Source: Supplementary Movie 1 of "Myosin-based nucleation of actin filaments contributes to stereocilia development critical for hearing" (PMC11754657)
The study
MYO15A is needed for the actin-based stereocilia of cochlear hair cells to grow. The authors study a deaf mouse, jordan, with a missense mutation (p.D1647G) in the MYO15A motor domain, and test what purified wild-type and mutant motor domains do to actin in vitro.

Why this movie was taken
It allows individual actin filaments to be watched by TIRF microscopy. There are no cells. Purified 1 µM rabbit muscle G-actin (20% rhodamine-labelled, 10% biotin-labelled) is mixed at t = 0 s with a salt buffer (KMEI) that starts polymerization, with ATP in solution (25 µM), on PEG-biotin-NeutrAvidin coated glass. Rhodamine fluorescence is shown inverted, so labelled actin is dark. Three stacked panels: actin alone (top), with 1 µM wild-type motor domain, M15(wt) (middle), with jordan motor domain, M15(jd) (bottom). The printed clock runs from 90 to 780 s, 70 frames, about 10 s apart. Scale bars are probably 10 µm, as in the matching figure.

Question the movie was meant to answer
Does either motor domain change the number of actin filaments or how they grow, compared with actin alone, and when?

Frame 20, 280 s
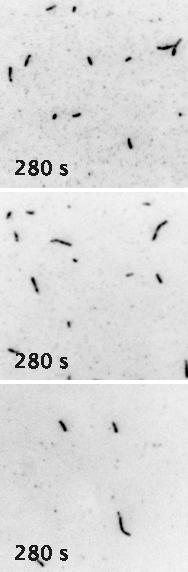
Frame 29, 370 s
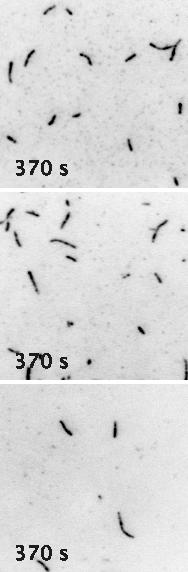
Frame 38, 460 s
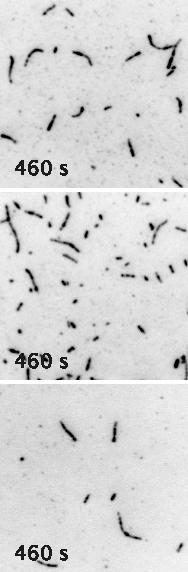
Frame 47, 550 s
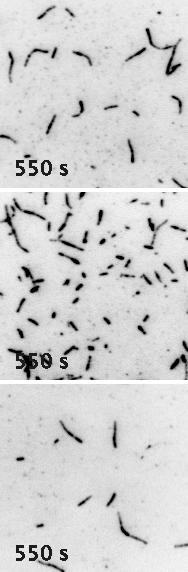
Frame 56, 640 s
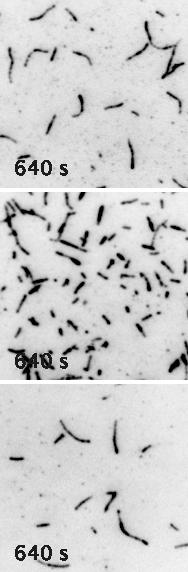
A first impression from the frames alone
New actin rods arise on the side and at the tip of one older filament, giving branch-like shapes without a branching factor. Seen: a faint side arm appears on the filament at about 360 s and lengthens outward by about 420 s. By 440 s a thick upright rod stands at that place. Actin specks near the filament's lower tip (440-480 s) are followed by a crosswise rod at the tip by 500 s, which then lengthens into a T. The first arm precedes the general burst. Inference: filament-bound motor may hold monomers or oligomers and favour nucleation beside an existing filament; landing of short filaments from solution is the simpler alternative. Actin alone also has a fork, so geometry alone is not proof.

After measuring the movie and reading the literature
Apparent actin branches probably arise from neighbouring filaments
Of two rods that seem to sprout from an older actin filament when the hair-cell motor is present, one clearly began as a separate filament and the other probably did, while a few sudden appearances directly on old filaments, seen with and without the motor, stay unexplained.

What could not be settled comes first. Whether the wild-type motor seeds filaments in direct contact with an old one needs two-colour actin, labelled motor and faster imaging, none of which this movie has. A test that I could run, for new signal touching old filaments, went against the simple chance reading: 13 of 48 wild-type starts, with 4.7 expected from area. Jordan (3 of 11, 0.3 expected) and, marginally, actin alone (3 of 18, 0.9 expected) also exceeded expectation. Looking at each event, 6 of 13 in wild type were swinging, growth or contact of something already visible, 2 were unclear and 5 had no visible precursor; jordan and actin alone had 1 of 3 each. The scoring was unblinded.

The reader's two rods are a narrower matter. The lower one began as a separate speck 7-8 px from the filament tip, stayed apart in 6 of 6 frames while lengthening and turning, and joined the tip only at 490 s. It did not sprout from the filament. The upper arm is less certain. Its first signal peaks about 1 µm from the older filament, with a lighter gap that then fills inward, and its outer end never moves outward between 350 and 430 s. At 440 s the crosswise arm is replaced by a darker upright rod, with no image shift. A filament held at its outer part that grew inward and then swung flat explains this, but a landing filament could have replaced it, and faint haze was present earlier.

Such behaviour is ordinary here. Isolated wild-type rods swing without a mother filament. In actin alone a separate rod joins a filament to make a fork, and in jordan a rod seen beside a filament ends up on it. Rods that start visibly apart show no preference for old filaments: 17 of 52 in wild type against 17.4 expected, and 23 of 91 against 32.2 in the one ATP-free movie. Twenty artificial near starts were detected, so a strong effect would have shown; a weak one would not.

The paper prints this field in Fig. 7A and concludes de novo nucleation, without discussing start positions in the passages read. The companion study, opened in passages, agrees on nucleation. Branch-like shape in these two rods is therefore not evidence for motor-driven side nucleation.

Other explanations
1. Ready-formed short filaments landing on or beside the old one (about 40% for the frame 36 rod; compatible with the main reading). FOR: the darkness jump; a rod ~10 px long at (38,279) within one frame, frame 43; jordan (110,443). AGAINST: a precursor was visible for both named rods.

2. Filament-bound M15(wt) favours starts in contact with an old filament (about 6%). FOR: raw excess of touching signal in wild type at all three thresholds; 40 side groups in wild type against 9 alone and 11 jordan in a looser detector; 5 of 13 wild-type events without a visible precursor. AGAINST: jordan, which the paper finds does not nucleate, shows a raw excess too (3 of 11, 0.3 expected), and events without precursor occur in jordan (1 of 3) and actin alone (1 of 3); no excess of separate near starts.

3. Side-by-side sticking of filaments, by motor or by methylcellulose crowding (about 15% as a contributor). FOR: new signal lies along filaments in wild type (36,287) and jordan (126,534). AGAINST: also a lump in actin alone (175,63), so a motor role is untested.

4. Severing or splaying of the mother (about 3%). AGAINST: its lower segment keeps near-constant intensity in frames 27-37.

5. Registration or display artefact (about 2%). AGAINST: shift 0.0 px in frames 34-37. Dark rods are clipped, so intensities are lower bounds.

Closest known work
Nearest opened: PMC11754657 (source): same movie, de novo nucleation by wild type and not jordan; where filaments start relative to old ones is not tested in the passages read.

PMC9299544 (opened in passages): companion structural and TIRF study; the same motor raises filament density and slows elongation, explained by motors reinforcing contacts between actin protomers. No side nucleation in the passages found.

PMC4375888 (opened in passages): side-binding tethers including NEM-myosin change end growth; not new side filaments.

PMC3762362, PMC10816697, PMC7522023 (not opened, abstracts only): Arp2/3 branches from mother sides, or myosin 1b reducing them; Arp2/3 is absent here.

Left as new: only my start-position counts, which are mainly negative or confounded; no new biology.

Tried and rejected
1. First start-position test at three thresholds: wild type 15-18 seen, 13.3-18.4 expected; jordan 2-3 seen, 0.9-1.7 expected, too few to interpret.

2. Side-signal detector, 40 wild type, 9 alone, 11 jordan: not a branch count, because motion triggers it and density differs.

3. Touching-start test: positive in wild type and jordan and marginal in actin alone at one threshold. Not accepted as evidence of nucleation, because by-eye scoring shows 6 of 13 wild-type events were motion, growth or contact; not dismissed either, because scoring was unblinded and 5 of 13 remain. Its 12 injected touching starts raised the count (10 to 21 at threshold 60), so it does detect them.

4. 5 px near-start null: control not significant (p=0.11), so not used.

5. Rod identity from darkness: inconclusive through clipping and evanescent depth.

6. Movie 2 had no time-stamp mask; its panel seams match the crop.

